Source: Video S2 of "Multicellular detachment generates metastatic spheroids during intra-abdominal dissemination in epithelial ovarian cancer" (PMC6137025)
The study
The authors use live imaging of 3D cultures and mouse models to study the early steps by which epithelial ovarian cancer spreads within the abdomen, including where the multicellular spheroids found in ascites come from.

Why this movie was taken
It is part of the basic description of how cells behave at the surface of a free-floating organoid. Human OV90 ovarian cancer cells were grown as hanging drops for 24 h to form organoids, then moved to non-adhesive (polyhema-coated) chambers in growth medium with 20% methocel, without embedding in extracellular matrix. No drug treatment or fluorescent marker is described for this movie; it is a single greyscale transmitted-light (DIC) view, 20x 0.8 NA objective, at 37 °C and 5% CO2. The methods give one image every 10 min for 15–22 h; this file has 52 frames and may be an excerpt, so its exact time span is not known. No clock or scale bar is visible in the first and last frames.

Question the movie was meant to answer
How do cells at the edge of the organoid behave over time, and does their contact with the rest of the organoid change?

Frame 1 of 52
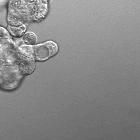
This OV90 organoid is a mass of ovarian cancer cells held together only by contacts between the cells. With a non-adhesive chamber and no added matrix, edge cells can grip their neighbours but little else. In epithelial cancers generally, cadherin junctions coupled to cortical actin resist separation, while actomyosin tension, blebbing or division can strain those contacts. Ovarian tumours shed single cells and clusters into ascites, so the movie asks whether surface cells stay anchored, move over the mass or loosen from it.

At the start, the organoid is lobed rather than compacted into a smooth sphere: rounded cells bulge from its margin, suggesting that cortical tension is strong relative to adhesion there. One cell, or possibly a closely joined pair, projects into the medium as a blunt, smooth-edged finger, its base still broad against the mass. The smooth round compartment inside it could be a large vacuole or a nucleus, with granular cytoplasm gathered toward the free tip; DIC alone cannot settle which. A small round cell sits in the cleft beside it, near a bridge of cells that appears to link two lobes. No cell is visibly free, and a single frame cannot tell protrusion from incomplete compaction.

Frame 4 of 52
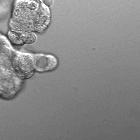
The surface cells are exchanging neighbours without leaving the organoid. The small round cell that rested against the flank of the finger draws up to the cell beside it at the bridge. By the current frame the two form a tight pair tucked under the upper lobe, and a gap has opened between them and the finger. New cadherin contacts could zip such cells together while cortical tension pulls in their free surfaces. Because the upper lobe also shifts toward the pair, some of this may be passive rolling of an unanchored mass rather than crawling.

The projecting cell swings as a unit toward the lower lobe but stays about as long and keeps its broad base, so its anchorage has not visibly weakened. Its pivoting suggests a flexible attachment or movement of the tissue beneath. The smooth compartment persists, and its slightly softer outline may only reflect focus. No cell has detached.

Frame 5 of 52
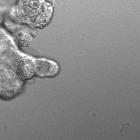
The contact between the two small cells beneath the upper lobe proves short-lived. In one interval the tight pair gives way to a single rounded, granular cell lying nearer the main mass, with a smaller, fainter cell or fragment against the lobe. The lobe itself has drawn away from the finger, and paler tissue now spans the widened cleft. This weakens my earlier suggestion of zippered cadherin junctions: the pair may have been only loosely adherent, or partly overlapping in depth. Rolling of the unanchored lobe could pull or rotate such cells apart without active crawling, and the altered surface texture suggests that some cells also moved through the focal plane.

The projecting cell swings further toward the lower lobe at nearly the same length. Its base still meets the granular neighbour behind it across a broad junction, which evidently tolerates this movement. No cell is visibly free of the organoid.

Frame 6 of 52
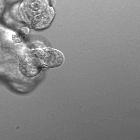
The organoid appears to roll as a whole, carrying its edge cells to new positions and depths. The projecting cell reverses its earlier swing and moves back toward the upper lobe, while the lower lobe shifts outward and blurs. Such coordinated movement favours passive turning of an unanchored mass over crawling by the finger, although local contractility could contribute.

The turn exposes a deeper notch between the projecting cell and its granular neighbour, each now bulging as a rounded body. Cortical tension may be rounding them and narrowing their shared junction, but a new viewing angle could open the same notch. They remain joined on the side facing the upper lobe, so the contact has not failed. The finger's smooth compartment is now hard to separate from its granular cytoplasm.

The single granular cell in the cleft can no longer be identified. A blurred, rounded body behind the finger and a small, bright one under the upper lobe are candidates, so its disappearance is not evidence of shedding.

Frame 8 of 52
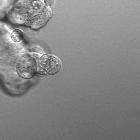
The finger now looks like at least two joined cells, with a rounded one at the tip. By the current frame a nearly circular outline encloses the tip, and a curved boundary separates or overlaps it with granular cytoplasm nearer the base. Cortical actomyosin tension probably rounds the tip cell while adhesion holds it to its partner. Early mitotic rounding is possible, but no chromosomes or division furrow can be made out, and rotation could also expose a cell that was already round.

The notch at the base first fills in as the finger swings toward the lower lobe, so its earlier deepening was not progressive loss of contact. The granular neighbour keeps a broad junction with the finger's base.

In the cleft, a round granular cell comes progressively into view on the main mass, probably from the granular patch already there, so the "missing" cell may never have left. The small bright body under the upper lobe is no longer visible; it may lie behind the lobe, and its release was not seen.

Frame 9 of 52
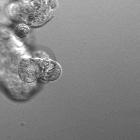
The small granular cell in the cleft changes which part of the organoid it is closest to. It moves most of its own diameter away from the main mass and now sits against the underside of the upper lobe, while the granular neighbour and lower lobe shift the opposite way. Whole-organoid rolling alone would not easily give this relative movement. The cell may be crawling or rolling between loosely adherent surfaces, or being carried by the upper lobe, which also shifts away slightly. It stays wedged in the cleft, and whether it still touches the main mass is unclear.

The finger and its granular neighbour draw closer together: the pale strip between them is lost, and a nearly continuous outline runs over both on the side facing the upper lobe. Expanding adhesion could flatten cells together this way, but rotation could also overlap them. The circular tip outline seen earlier has merged into granular texture, which weakens the suggestion of mitotic rounding. The finger remains attached.

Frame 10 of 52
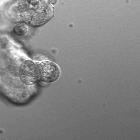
The projecting cell and its granular neighbour round up against each other while staying joined, so each now reads as a separate, nearly circular cell. The finger has become shorter and more spherical. The outline that ran almost straight over both cells now dips between them, and a notch remains on the opposite side. The smoother merging in the last note was therefore brief and probably not expanding adhesion. Cortical actomyosin tension could pull in the free surfaces while the junction resists separation, though a slight turn could also expose rounder profiles. The finger's free part now looks like one cell, so my two-cell reading may have come from overlap with neighbours.

The main mass, carrying this pair, shifts away from the upper lobe, and the cleft widens. The small granular cell stays behind against the upper lobe, supporting stronger attachment there than to the main mass. A blurred cell still lies behind the finger, and no cell has visibly detached.

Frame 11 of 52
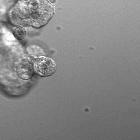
The projecting cell now seems to hold on to the organoid through a narrower contact. Its own outline can be followed around much of its base, and a dark gap separates it from the granular neighbour, leaving a small granular bridge on the side facing the upper lobe. Cortical tension may be peeling the junction back toward this last adhesive patch. A slight turn could also stop the two cells overlapping, and earlier notches here refilled, so this is not yet loss of anchorage. The cell's rougher edge could be small blebs or just a change in focus.

The main mass swings back toward the upper lobe, narrowing the cleft and wedging the small granular cell against both surfaces. Its apparent preference for the lobe may therefore have reflected position more than stronger adhesion. The blurred cell behind the finger emerges further as a rounded body beside the main mass, consistent with turning that uncovers deeper cells. No cell has detached.

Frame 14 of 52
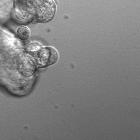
The projecting cell's contact with the organoid is not progressively narrowing. As it swings toward the upper lobe, the dark gap at its base closes and a broad granular junction with its neighbour reappears, so the narrow neck in my last note was probably a matter of viewing angle.

A smooth, organelle-poor cap now covers its free end, bounded inside by a dark curved line. The cap persists while its shape and texture vary, becoming clearest in the current frame. This could be a large bleb, with cytosol pushed outward by cortical contraction, but typical blebs retract within minutes. A closely joined tip cell or a large vacuole also fits, which reopens the two-cell reading.

The small granular cell in the cleft becomes almost spherical and shifts outward from the main mass as the upper lobe recedes. It now has little visible contact with either, though a dark patch beneath it may be a remaining link. The upper lobe resolves into two rounded bulges, probably through turning. No cell has clearly detached.

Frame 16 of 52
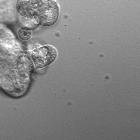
The projecting cell's cap fills with granular cytoplasm, so it is no longer an organelle-poor compartment. The granules appear progressively while the rounded outer edge stays in place. A bleb can do this when its cortex reassembles and organelles flow in instead of the membrane retracting, but a focal shift through a separate tip cell could look the same. The dark inner boundary persists, now curving around a paler area, so the two-cell reading stands. A large empty vacuole at the tip is less likely.

A pale, smooth bulge emerges on the flank facing the lower lobe. It may be a new bleb, though a faint shadow there beforehand also suits a deeper cell turning into view. A thin line marks the junction with the granular neighbour, which remains broad.

The small granular cell first presses back against the main mass, then sits under the upper lobe as that lobe swings inward. This supports its being passed between moving surfaces. The dark patch beneath it persists as the gap lengthens, possibly as a tether. No cell detaches.

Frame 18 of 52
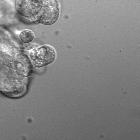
The small granular cell in the cleft loses its contact with the upper lobe but stays beside the main mass. The lobe draws away over both intervals and the cell does not follow, leaving clear medium between them, so their contact was probably too weak to resist the lobe's movement. The cell is now nearly spherical, as expected if cortical tension acts on a surface with few adhesions. A small rounded body lies beneath it, near the base of the projecting cell, where the dark patch was. This may be a cell fragment, a bleb or part of a deeper cell, and whether it holds the small cell in place is unclear.

The projecting cell shortens and rounds slightly, with a pale gap along part of its base. Fine strands toward the main mass could be stretched remaining attachments, though overlapping edges would look similar. The pale flank bulge persists as a blurred outline, which favours a deeper cell over a short-lived bleb. Neither surface cell has clearly detached from the organoid.

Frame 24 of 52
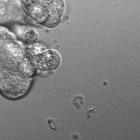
The cells at the cleft now form a more continuous chain, so the surface cells look better anchored than before. A rounded, granular cell comes progressively into view between the small cell and the base of the projecting cell, and by the current frame it appears to touch both. The small body I saw beneath the small cell was therefore probably the edge of this deeper cell, not a fragment or a tether. Slow turning of the organoid could uncover it, though the cell could also be squeezing outward. The small cell stays nearly spherical and moves with the main mass, consistent with a small but lasting attachment.

The projecting cell regains a broad granular contact at its base, so the earlier pale gap was not progressive detachment. Its smooth oval compartment fades, briefly returns and is again indistinct, which suggests changing focus more than lasting remodelling.

The upper lobe shows more separate rounded cells, probably also through turning. Small, irregular bodies appear in the medium late on, but none was seen leaving this margin, so they are not evidence of shedding here.

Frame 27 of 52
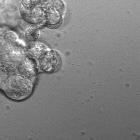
The small cell in the cleft regains contact with the upper lobe while staying beside the deeper granular cell, so it now appears to bridge the two. The lobe advances toward the main mass and the small cell shifts to meet it. By the current frame, granular material joins its lobe-facing side to the lobe and its sharp round outline is partly lost. New adhesion is possible, but the lobe pressing over it or a focal change could look the same, and their earlier contact did not last.

The projecting cell seems to change which neighbour it is broadly joined to. A dark, curved boundary sharpens along the granular neighbour, while a continuous outline links the projecting cell to the deeper cell. Its granules draw back from the free edge, leaving a thin smooth rim that could be a new bleb or an overlapping cell.

Another rounded cell bulges from the main mass beside the cleft, probably uncovered by turning. No cell detaches.

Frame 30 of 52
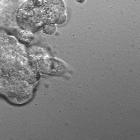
The projecting cell switches from a rounded shape to a polarised, protrusive one. It first sends a thin process from its smooth cap into the medium, then within one further interval its whole free end tapers to a short forked tip. Blebs are typically round, so these narrow prongs better fit actin-driven protrusion. With no matrix there to grip, the cell is probably probing more than pulling itself outward. Turning could reveal a process that previously pointed along the viewing axis, but the accompanying tapering favours a real shape change. Its base stays broadly joined to the deeper cell and the mass, so protruding does not yet mean detaching.

On the upper lobe, a cell grows from a crescent at the margin into a nearly complete sphere with a narrow visible contact. It may be rounding out of the lobe or being uncovered by turning.

The small cleft cell regains its round outline, then shifts along the main mass and becomes irregular as the lobe closes in. This weakens the case for new adhesion to the lobe.

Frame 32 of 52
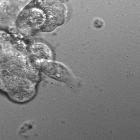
The projecting cell continues to polarise, lengthening by roughly a third and bending toward the lower lobe. Its forked tip gives way to a smooth, tapering front, while granules stay behind in the cell body. Actin-driven protrusion could exclude organelles this way, and persistence over successive frames argues against a brief bleb. The dark internal boundary is lost and the body now reads as one spindle-shaped cell, favouring a single cell over my two-cell reading, though focus could hide a junction.

Its attachment looks narrower as the deeper cell rounds into a distinct dome beside it. Opposing cortical tension may be shrinking their contact, but earlier gaps closed again, and the base still meets both the deeper cell and the main mass.

The sphere on the upper lobe merges back into its outline, so it was not progressively shedding. The small cleft cell becomes indistinguishable among granular cells as the lobe presses in. A small round body drifts in from outside the view and was not released here.

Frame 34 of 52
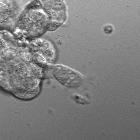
The projecting cell shifts its granular body away from the organoid while staying attached through a smooth, thin base. First the base narrows almost to a point. Then a pale, organelle-poor zone, about a third as long as the body, separates the granules from the main mass, and the edge facing the deeper cell continues across it. This could be a stretched stalk or thin sheet, with adhesion holding the membrane at the junction while cortical contraction pushes organelles outward. Turning could also expose a thin, overlapping part of the base. The contact is clearly altered, but the cell has not detached.

The front does not keep lengthening: its taper gives way to faint wisps and then a blunter end, so the smooth front in my last note was not stable. The wisps may be thin actin-based protrusions, though they lie partly out of focus.

The deeper cell's dome enlarges and meets the advancing upper lobe, while a small, bright oval body appears at its base, possibly uncovered by rotation. The fragment near the projecting cell's tip drifts in through the medium and was not shed by it.

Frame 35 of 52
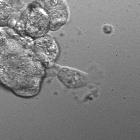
The projecting cell pulls its granular body a little farther from the organoid while its thin, organelle-poor base holds. The body advances by about one-sixth of its own length, whereas the nearby margin of the main mass hardly moves outward and the dome moves only about half as far, so passive carriage explains at most part of this step. The pale zone widens slightly and persists, which favours a real stalk or thin sheet over brief overlap. The edge facing the upper lobe now runs almost straight from the dome to the cell's front, as a membrane under tension might, while the granules remain gathered in a compact oval.

The front stays thin and poorly defined. Faint wisps lie between it and the drifting fragment, but whether they are protrusions touching it is unclear.

The upper lobe settles more broadly against the dome along a continuous dark boundary, showing closer apposition but not necessarily new adhesion. The bright oval at the dome's base blends into granular texture while a smooth round body appears deeper in the cleft, both consistent with continued turning. No cell detaches.

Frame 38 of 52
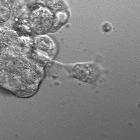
The projecting cell moves its granular body farther from the organoid, stretching the attachment it leaves behind. The pale stretch between the body and the dome's base more than doubles in length over these intervals while the main mass barely shifts, so the cell itself, not the rolling organoid, accounts for most of the separation. The body grows shorter and blunter, and the cell's edge is drawn into a thin line running to the dome's base. There it lines up with a bright band that may be the strained junction, or the cell's rear wedged between neighbours. Membrane and cortex probably stretch here while adhesion holds, though a tilt could add apparent length. The tether is intact.

The ragged front persists after the drifting fragment leaves, so those wisps are probably the cell's own protrusions.

The upper lobe pushes out one smooth, granule-free bulge that is gone by the next frame, as expected of a retracting bleb. A pale round compartment inside the margin may be its remnant.

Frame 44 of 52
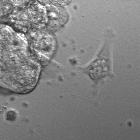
The projecting cell becomes a spread, migratory-looking cell and draws farther from the organoid, thinning its tether. The body moves outward by roughly half its length while the main mass shifts slightly the other way, and the span from the dome to the granular body about doubles. Spikes first ring its ragged front. The front then widens into a thin sheet, and the cell becomes kite-shaped, with a long extension reaching sideways past the dome and a narrow tail behind. Its straight or inward-curved edges suggest actomyosin tension between anchored points. The cell may therefore have found something to grip, perhaps the chamber floor or matrix it secreted, which weakens my view that it was only probing.

The tether gives way at one place rather than thinning evenly. The bright strand from the dome's base keeps nearly the same length, while the stretch between its outer end and the tail dims almost to the level of the medium about midway and lengthens as the cell withdraws. A faint thread seems to cross it one frame before the end, and the last frame shows a gap. This weak spot could be the failing cell junction or just the thinnest membrane, and a thread too fine to see is not excluded. A pale sheet persists beside the strand; it may be trailing membrane or the thin edge of a neighbour.

The dome pushes out a smooth bulge for a single frame, as a short-lived bleb would.

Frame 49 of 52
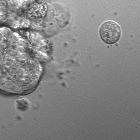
The projecting cell has now separated from the organoid as a single, motile cell. Its tail toward the dome is gone at the start of this interval and no link reappears. The strand left on the organoid loses its taut line, fades and swings toward the lower lobe, as a released tether might. The pale sheet beside it stays with the organoid for several frames, so it was either membrane left behind or a neighbour's thin edge.

The free cell becomes a spindle roughly parallel to the margin and advances along its own long axis, past the dome, trailing a thin, beaded tail like a retraction fibre. This supports migration on something it can grip, probably the chamber floor or matrix it deposited. It then draws its rear forward within about one interval, becoming first a rounded body where its front had been and then a nearly perfect sphere, with a few small bodies at the rear. Loss of rear adhesion under cortical tension could do this: HeLa cells losing adhesion in interphase round up by a path much like mitotic rounding (PMC10165398). Mitotic rounding is therefore also possible, though no chromosomes or furrow are visible. The smooth outline argues against apoptotic fragmentation.

A cell at the upper lobe's margin turns pale and broad while its edge stays defined, probably by flattening. A second edge cell may thus be spreading too. The dome shrinks back and its edge turns ragged.

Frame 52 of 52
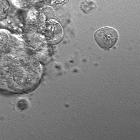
The escaped cell remains separate and intact, and begins to lose its spherical shape. It stays almost round for most of the interval, then in the last step becomes a broader, blunt teardrop with granules gathered centrally inside a smooth rim. It also shifts by roughly a quarter of its diameter, with its narrow end toward the small bodies at its rear. Those bodies travel partly with it, so they are probably attached to the cell or carried in the same flow, and they do not show that it is pulling on fixed anchors. No division furrow forms. The return to asymmetry within a few frames suggests renewed adhesion or protrusion, but mitosis without visible division yet cannot be excluded.

The pale, flattened cell at the upper lobe's margin probably rounds up too. In one step its broad area gives way to a sharply outlined sphere pressed against the dome, about the size of the escaped cell, while a small dark body that marked the flattened cell's outer edge stays in place. The main mass does not move during this step, so sudden turning is unlikely, although a cell rising into focus could look similar. Spreading and rounding may therefore not be peculiar to the cell that left.

A small granular bulge on the dome's edge is brief, as a bleb could be. A second rounded cell enters view apart from the mass, but its release was not seen. Only one cell's detachment was followed here.

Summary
This OV90 organoid has no added matrix, so its shape and the anchorage of its edge cells depend mainly on cell–cell adhesion balanced against cortical tension. Times assume 10 min per frame, which this file does not confirm.

From frames 1 to 27 (about 0–4.3 h) the mass rolls, and its edge cells round up, shift and change apparent neighbours. The largest jumps, up to about 0.4 of a rounded cell's diameter per frame, come before frame 12, and the main mass is almost still after frame 36. Gaps at the base of one projecting cell repeatedly open and close, so it stays anchored. At frame 29 (about 4.7 h) that cell extends a thin process, then polarises with a forked and later tapering front. By frame 34 (about 5.5 h) its granular body is held by a thin, organelle-poor base. The base stretches as the body moves away under more than passive carriage, and from about frame 41 (6.7 h) the link fades next to the cell's tail while the front spreads. A gap shows at frame 44 and no link at frame 45 (about 7.2–7.3 h), and the strand left on the organoid falls slack. The free cell moves as a spindle alongside the mass, draws its rear forward and rounds up at frames 48–49 (about 8 h), and is regaining asymmetry at frame 52 (8.5 h). Membrane and cortex probably stretched until the last link failed, but no molecule was visible.

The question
Partly answered. Edge cells are mobile and repeatedly reshape their contacts, and one lost its contact with the organoid entirely. It is attached at frame 1, and rounded but still joined at frames 9 and 18. It is tethered by a thin base at frame 34 and alone in the medium at frame 52. The last faint thread is seen at frame 43; its absence from frame 45, the slack strand and the cell's independent movement make separation convincing. Whether a junction parted or a thin membrane tore is not resolved. Only this one release was followed: the other free bodies at frame 52 have no observed origin. One focal plane and a rolling mass leave many earlier contact changes ambiguous, and shedding frequency and mechanism are not shown.

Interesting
1. The cell became protrusive before it separated (frames 29–44), so release may involve active pulling as well as weakened adhesion. The order is fairly certain, but causation is not. Inhibiting Arp2/3 or myosin II while imaging LifeAct and E-cadherin would test whether protrusion or junction loss comes first, and whether the link fails at the junction.

2. The cell spread, acquired straight, taut edges and trailed a beaded tail (frames 40–47), although the chamber should be non-adhesive. A second cell at the organoid's margin also seemed to flatten (frames 45–51), and the mass had stopped shifting by then, as if something had been gripped. High-grade serous ovarian cancer spheroids can make their own matrix in suspension, mostly after the first two days (PMC9977464), so secreted matrix and imperfectly coated floor are both possible. My confidence in traction is moderate and in its source low. Confocal z-stacks, fibronectin staining, integrin-blocking antibodies and cells over fluorescent beads could separate these.

3. The free cell rounded abruptly, then became teardrop-shaped without a visible furrow (frames 48–52), and the second flattened cell probably rounded up at frame 52, apparently leaving a small body at its former edge. This could be a pause in adhesion or a switch in motility, with mitosis less likely but not excluded because the movie ends soon after. Confidence is low. An H2B label, a caspase reporter and longer tracking would distinguish mitosis and early death from renewed migration, and show whether single cells rejoin an organoid or divide to form spheroids.

